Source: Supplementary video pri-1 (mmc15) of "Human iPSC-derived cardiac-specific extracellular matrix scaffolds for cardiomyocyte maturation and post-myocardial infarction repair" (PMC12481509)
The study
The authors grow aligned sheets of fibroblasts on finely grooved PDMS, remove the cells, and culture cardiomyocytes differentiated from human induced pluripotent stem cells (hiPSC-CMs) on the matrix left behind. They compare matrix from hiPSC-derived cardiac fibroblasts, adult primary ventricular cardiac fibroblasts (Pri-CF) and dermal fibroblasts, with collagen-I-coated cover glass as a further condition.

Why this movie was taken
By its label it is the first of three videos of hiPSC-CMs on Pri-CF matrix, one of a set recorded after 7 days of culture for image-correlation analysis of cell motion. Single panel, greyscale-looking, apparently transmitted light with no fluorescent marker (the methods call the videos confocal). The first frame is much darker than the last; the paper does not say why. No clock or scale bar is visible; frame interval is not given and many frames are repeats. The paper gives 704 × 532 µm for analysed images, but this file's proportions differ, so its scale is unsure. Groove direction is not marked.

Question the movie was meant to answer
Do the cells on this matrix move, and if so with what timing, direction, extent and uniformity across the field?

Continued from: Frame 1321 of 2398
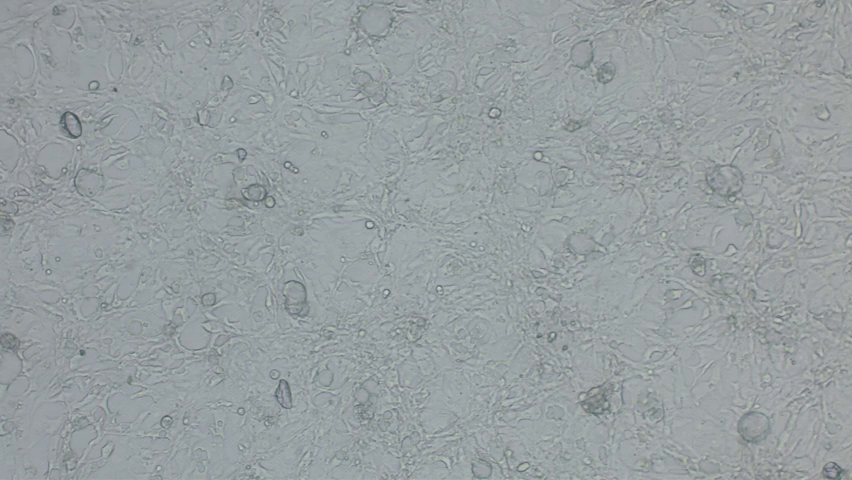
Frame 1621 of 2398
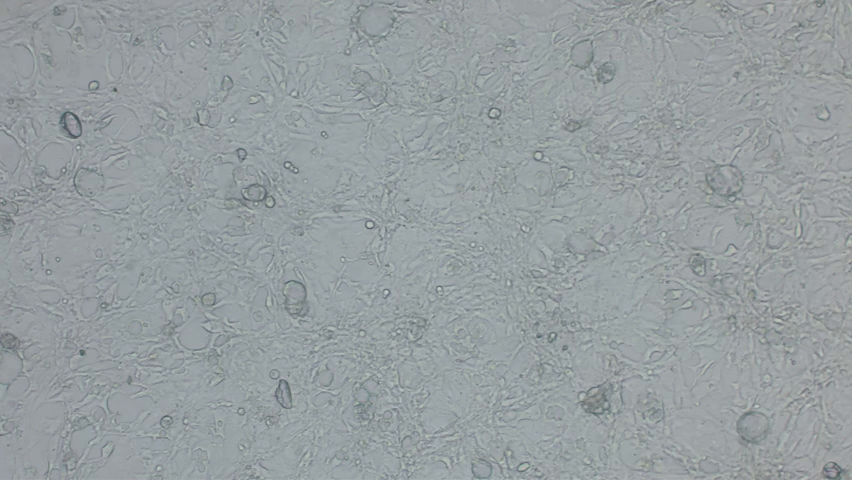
The cardiomyocytes beat seven times, and the final frame catches the layer contracted. The edge bundles, the spiky-rimmed ring and the forked strand are displaced again, in the same directions as in earlier beats. Bundles on opposite sides of the field start to shorten within a few frames of each other, with no wave that I can resolve at this sampling. The simplest explanation is that excitation spreads through gap junctions faster than these frames can show, although mechanical pull alone can move neighbours that are not excited.

The rhythm probably arises within the culture. In other work, hiPSC-CMs have little inward-rectifier potassium current to hold the resting potential, so they depolarise and fire spontaneously (PMC10751953). External pacing would look the same and is not marked. The dark oval stays still through all of this, so stillness of such a body is no evidence that the cells beneath or beside it are silent.

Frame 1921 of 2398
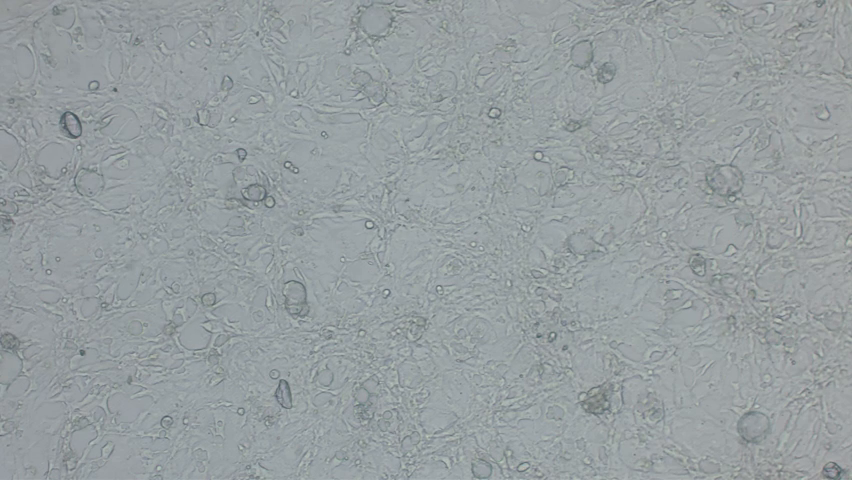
The cardiomyocytes relax from the contraction that opened this stretch, beat six more times and are at rest as it ends. The crowded band takes part, but weakly: the granular clump, the cluster of small dark bodies and the rounded body with a pointed process are each pulled by a small, repeatable amount and return. Densely packed cells could pull against each other, so their forces may partly cancel; alternatively, few of them may be myocytes. The larger movements are along bundles beside clear areas, where there is less tissue opposing the pull.

The granular clump shifts as a unit and keeps the arrangement of its lobes. It may be carried by the cells around it, so its movement shows attachment rather than its own contraction. In other cells, apoptotic blebbing remodels the surface over minutes, so active blebbing is unlikely if enough real time has passed; stable or already dead material would still fit.

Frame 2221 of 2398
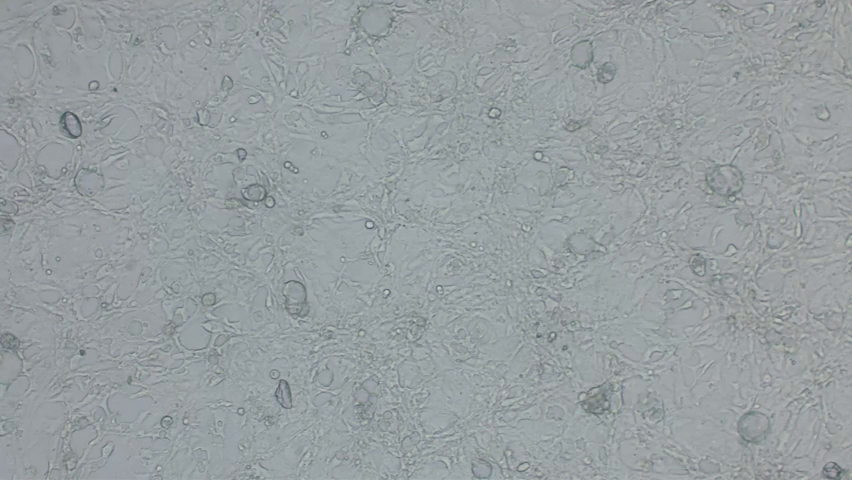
The cardiomyocytes beat seven times, still 40–48 frames apart and at a similar strength, and are relaxed at the end. A rhythm this steady fits a stable pacemaker and full calcium reloading between beats.

In the crowded band, the pale rounded body is tugged slightly with each beat, and its pointed process returns to the same resting position without extending or retracting. That fits stable adhesion to cells that pull on it, but it does not show that the body itself contracts or is alive. Across the wider layer the moving bundles have no common direction: some pull along the streak axis, others across it, and some in opposite senses. The contraction is therefore coordinated in time much more than in direction. Opposed pulls would cancel over the whole layer, which helps explain why beating of this kind is easy to miss by eye.

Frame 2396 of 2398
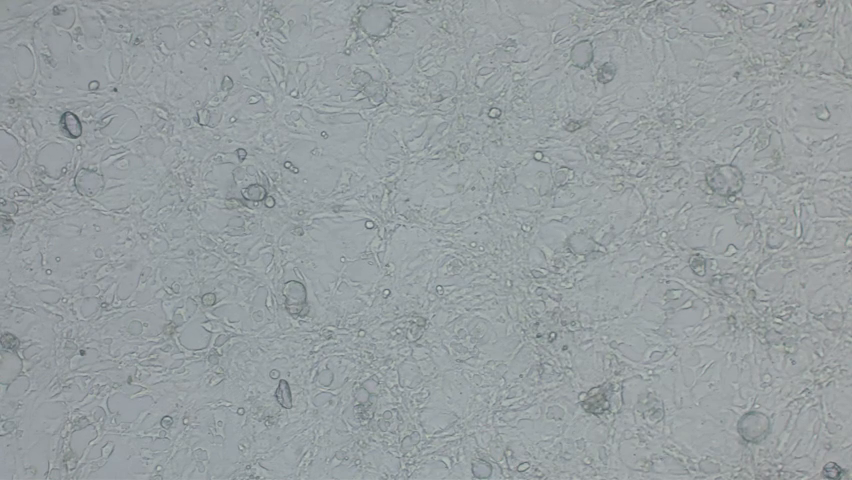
The cardiomyocytes beat four more times and end the movie relaxed, the last contraction having ended just before. Beating therefore continues from the first frames to the last, about 55 contractions in all, with no lasting shortening, creep or detachment. The dark oval and the elongated dark body stay still throughout, while the edge bundles, the forked strand and the spiky-rimmed ring move with each beat.

For the movie's question, the cells do move: rhythmically, about every 44 frames, displaced for roughly 13 of them. The movement is small, at most about 0.2% of the field width, and involves a little under half of the small regions that can be followed. It is nearly simultaneous across the field but has no shared axis. The matrix therefore supports attached, beating and probably coupled myocytes here. One field, with the groove direction unmarked and no real time, cannot attribute the rhythm or the mixed directions to the Pri-CF matrix.

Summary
In beating cardiomyocytes, depolarisation opens L-type calcium channels, calcium release from the sarcoplasmic reticulum drives cross-bridge cycling, and calcium removal relaxes the cell. Gap junctions can spread excitation, while cadherin junctions and integrins carry force to neighbours and to the Pri-CF matrix.

The cells beat throughout the movie. A first contraction is probably under way by frame 9, although the picture is dim; later ones begin near frames 47 and 91, and about 55 occur in all. Shortening takes about four to eight frames; the cells hold, return quickly, and recover the last part more slowly. Bundles beside a clear area at the field's edge, a forked strand and a ring with pointed processes move most. The dark oval and the elongated dark body do not follow, so they are poor markers. Amplitude is steady and positions recover after each beat, with no creep, migration or detachment. Without a marker, I cannot say which cells contract and which are only pulled.

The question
The movie answers yes. Timing: one beat about every 44 frames, mostly 40–48, with the layer displaced for about 13 of them. One interval of about 32 frames (493 to 525) may be a premature beat or lost frames. Extent: at most about 0.2% of the field width, in a little under half of the small regions followed. Direction: no shared axis; frames 45 and 53 show it best. Uniformity: nearly simultaneous across the field, with no resolvable wave, but uneven in strength. Smooth areas offer little detail to track, so their share is uncertain. Real rate is unknown because the frame interval is missing. The second Pri-CF video and one video each on hiPSC-fibroblast matrix and collagen also show rhythmic beating, so beating is not special to this matrix; movement was shared by more of the field in that hiPSC-fibroblast video, but one field each cannot establish a matrix effect.

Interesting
1. The cells contract together in time but not along one axis, although the matrix came from aligned fibroblasts. Myocytes may follow the matrix only locally. I am confident of the pattern, not its cause. Staining α-actinin, fibronectin and collagen, with groove direction recorded, would compare motion, cell and matrix orientation.

2. Large, clear, rounded areas persist, and some, such as the ring with pointed processes, are pulled with each beat and return. They could be gaps bounded by attached cells, vacuoles or blebs. I am confident that they are pulled but unsure of their identity. Membrane dye with z-stacks would separate these, and voltage or calcium imaging would show whether excitation travels around them.

3. A smooth area beside the ring below the dark oval contains a nucleus-like oval and nearly parallel strands that shift only slightly with the beat. It may be a broad non-myocyte pulled by neighbours or a weak myocyte. My confidence is low. Nuclear dye, cardiac troponin T, vimentin and phalloidin would identify it.

